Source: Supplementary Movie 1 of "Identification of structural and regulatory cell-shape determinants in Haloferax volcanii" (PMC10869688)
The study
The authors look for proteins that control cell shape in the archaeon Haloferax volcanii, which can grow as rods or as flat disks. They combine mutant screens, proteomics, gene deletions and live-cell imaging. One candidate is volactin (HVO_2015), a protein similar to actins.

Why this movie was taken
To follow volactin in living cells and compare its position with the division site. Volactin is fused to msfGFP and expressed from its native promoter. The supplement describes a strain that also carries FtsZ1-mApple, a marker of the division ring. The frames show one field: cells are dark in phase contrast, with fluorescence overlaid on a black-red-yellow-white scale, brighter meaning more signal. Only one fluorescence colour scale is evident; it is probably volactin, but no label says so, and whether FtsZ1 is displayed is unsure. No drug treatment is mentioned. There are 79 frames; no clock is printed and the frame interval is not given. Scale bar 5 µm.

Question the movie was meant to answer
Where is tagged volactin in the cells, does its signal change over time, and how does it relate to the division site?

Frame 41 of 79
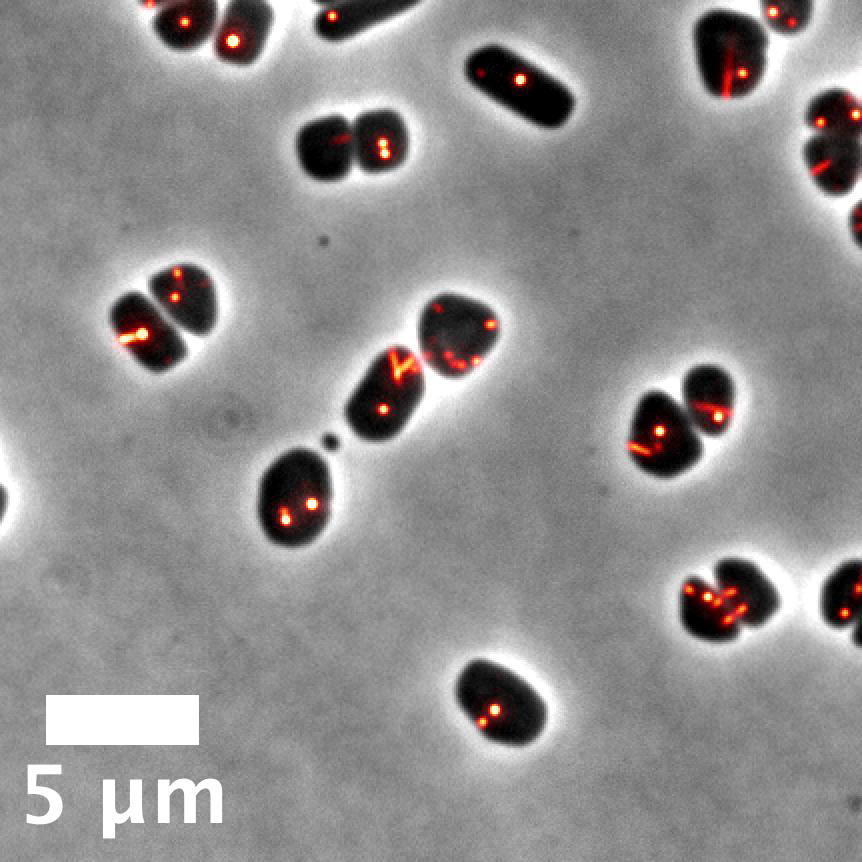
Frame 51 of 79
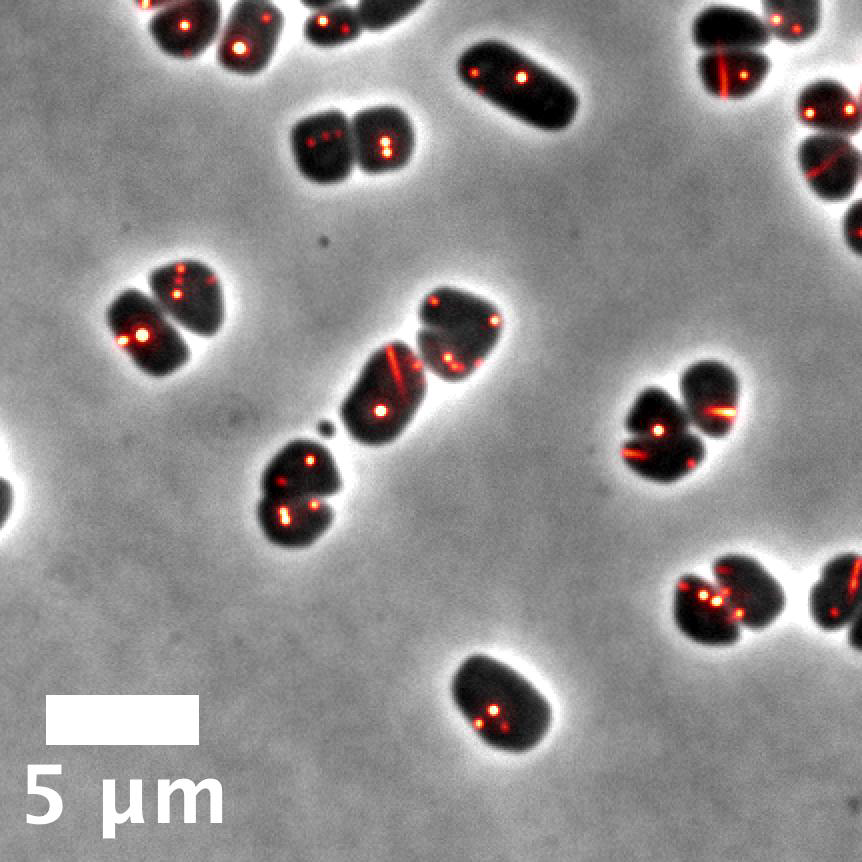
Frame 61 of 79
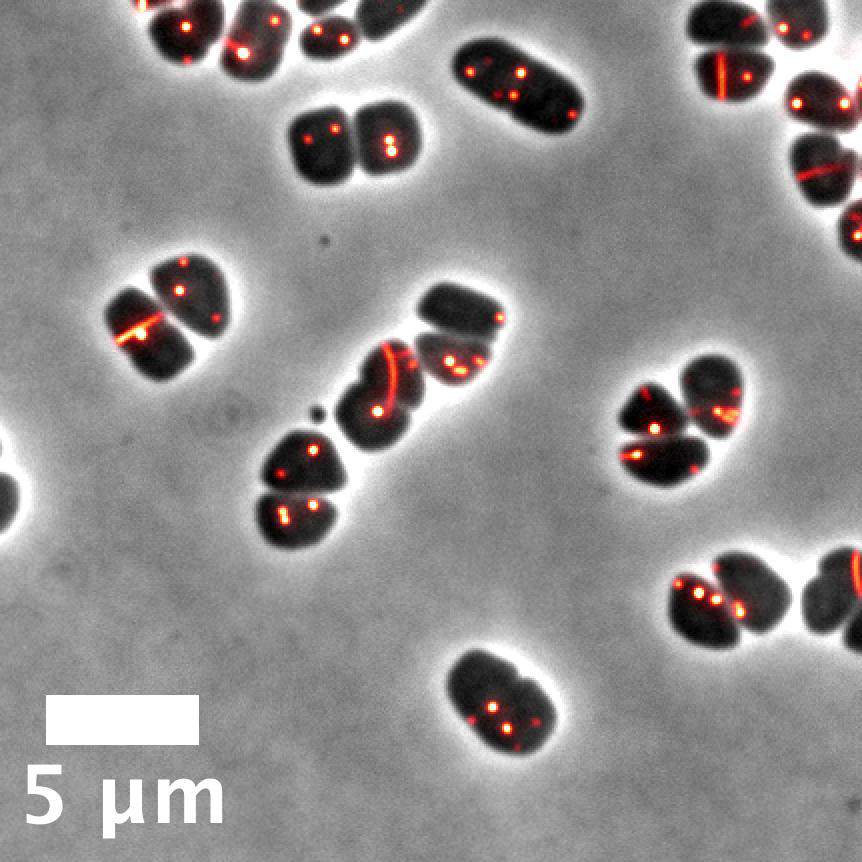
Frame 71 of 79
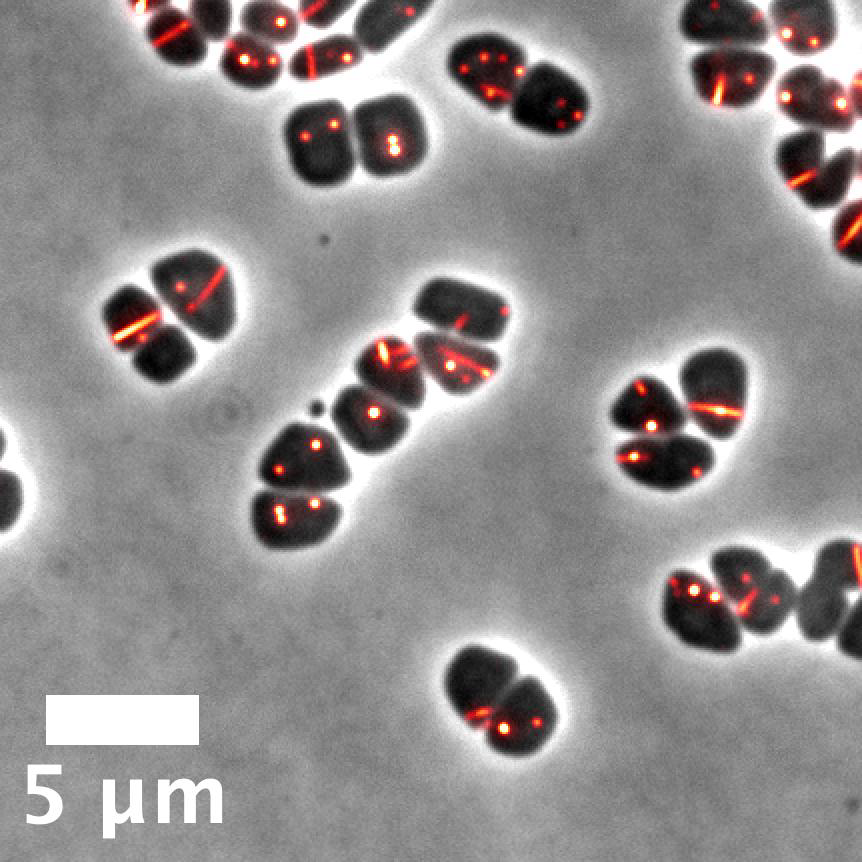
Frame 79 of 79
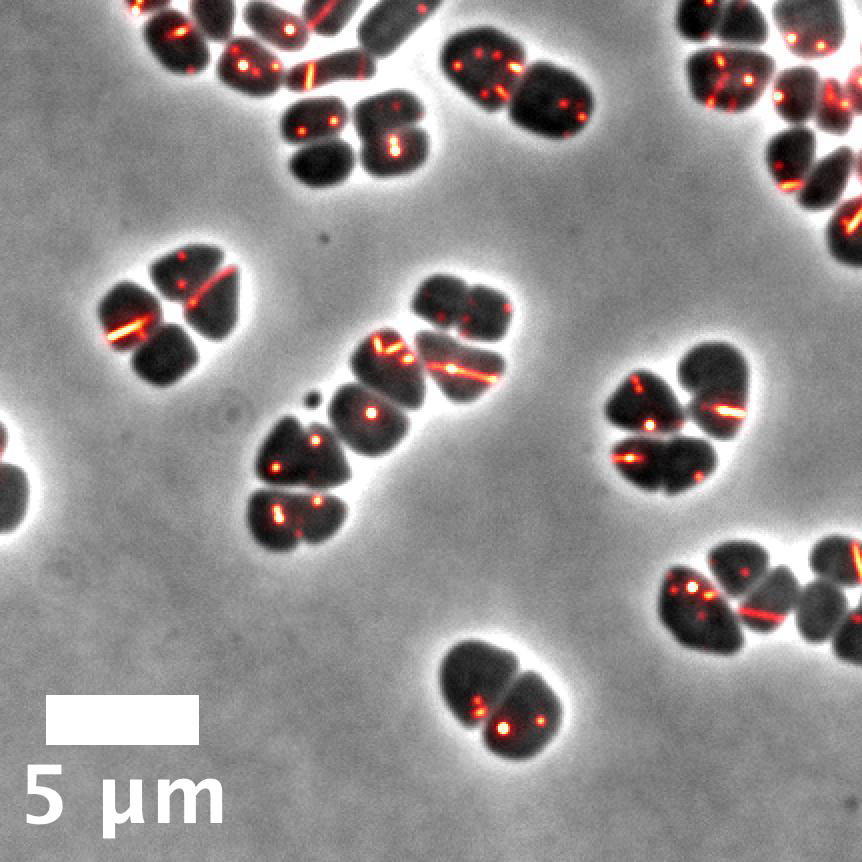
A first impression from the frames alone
One edge site fires a volactin filament twice: the first try collapses abruptly, the second persists until the cell cleaves. Seen: a faint stub appears at the cell edge (about 34-45), lengthens at 47, and by 50 spans much of the cell toward the bright inner focus. By the next sampled frame, 51, only an edge stub remains. Almost nothing is left there at 61, then a filament regrows from nearly the same edge at 63-65 and stays through 74-76, after which the cell cleaves alongside it. Established: actin-like filaments such as ParM, and the haloarchaeal Salactin, show dynamic instability with rescue or capture. Inference: slow growth, sudden loss and later stabilization suggest dynamic instability from an anchored end, with some late event such as capping, far-edge contact or bundling protecting the second filament. The earlier notes described only the second growth. The loss could also be a thin filament tilting or leaving focus.

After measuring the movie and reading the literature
One edge site regrows an actin-like filament
In one Haloferax cell, an actin-like filament grows several times from the same spot on the cell edge, once vanishing within a single frame, before a brighter filament crosses the cell and remains while the cell divides beside it.

Volactin is an actin-like protein of Haloferax volcanii. The first reader claimed that one edge site in a daughter of a plate-shaped cell grew a filament that collapsed abruptly, then a second that persisted until cleavage.

What could not be tested comes first. There is no z-stack, no ATPase mutant and no frame interval, so tilt, mechanism and rates are open.

The events themselves are real in this cell. A stub flickers at 33-44. From 45 a filament lengthens toward the inner focus, and between 50 and 51 it drops to a 0.4 µm stub, losing about 1.2 µm. A shorter try follows at 53. The site is empty at 59-61. A final filament reaches about 1.8 µm by 64, touches the far side at about 71 and lasts to frame 79, with a furrow beside it from about 75. So there are several tries, not two.

The claim is narrow. Collapse to a stub was found at 1 of 5 anchored sites measured; the other four showed partial shortening only. Nor is growth slow: 0.75 to 0.9 µm is gained in single frames, so the slow-growth, sudden-loss signature of dynamic instability is not demonstrated.

Whole-field defocus and splicing are unlikely, and no bright end-on spot appears at the anchor. But another spot in the cell brightens across the loss, and filaments lie obliquely in the paper's 3-D views, so local tilt keeps about 20%. Turnover remains the best reading, at about 75%.

Protection of the last filament by far-edge contact is not supported. Abrupt losses followed 0 of 139 frames with both ends near the edge and 3 of 196 with a free end, but 1 of 174 and 2 of 161 at a looser cut-off, and this detector missed the event in question. One free-ended filament lasts many frames and later breaks when spanning. The last filament is about twice as bright and field signal rises threefold, so more protein or bundling explains persistence equally well.

The source paper reports elongation, fast depolymerization and resemblance to dynamically unstable actins, marked in Fig. 5c in another cell of this field. Supplementary Fig. 8 has no dynamics. Salactin, in a related archaeon, is shown cycling repeatedly from one pole with one-frame catastrophes. What is left as new is one example of a single volactin site firing repeatedly before a lasting filament: a modest case of known behaviour.

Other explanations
- Tilt or local defocus of an intact filament at 51: about 20%. For: filaments lie obliquely in 3-D and patches are end-on filaments; another spot brightens at 51-52. Against: the stub stays put with no bright end-on anchor, and axis signal stays low apart from the short 53 try.
- Severing and dispersal of the distal part: possible within turnover. A new spot lies between the two left foci at 50-52 but is already there at 50.
- Duplicate or spliced frames: under 3%; none found.
- For the persistence of the last filament: rising volactin signal or bundling (field red rises about threefold; filament about twice as bright) explains it as well as far-edge contact does. The data do not separate them.

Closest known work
- PMC10746226 (Salactin, mBio 2023; opened at passages): nearest. A haloarchaeal actin that grows from a fixed pole (3.88 nm/s), undergoes catastrophe within one frame, and repeats several times from one pole in an hour, with kymographs. Same: repeated growth and sudden loss from a fixed site. Differs: protein, species, polar site.
- PMC10869688 (source; opened): same movie; states elongation, fast depolymerization and resemblance to dynamically unstable actins. Differs: no series from one site.
- PMC3794156 (ParM structure; not opened, abstract opening only): structural insight into dynamic instability.
Left as new: one volactin site in one cell showing a series of tries that ends in a lasting filament.

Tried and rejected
- First examined the lower-left sibling: wrong cell. Its filament shortens to a stub by about 48-49 gradually, then spans by 55 and persists.
- Splice and whole-field focus checks: no cause found.
- Strict object detector found 46 object-frames, some losses at the image border or touching it; replaced by ridges (a check failed on a library argument). Ridges join foci into false filaments in the target cell at 39-53, and missed the 50-51 loss.
- Five-site kymographs: hand-placed anchors; foci and merging patches inflate some jumps. They do not support repeated collapse to a stub at the other four sites.
- Growth in nm/s not calculated: no frame interval, and Fig. 5c panels do not match the movie at even spacing by eye.

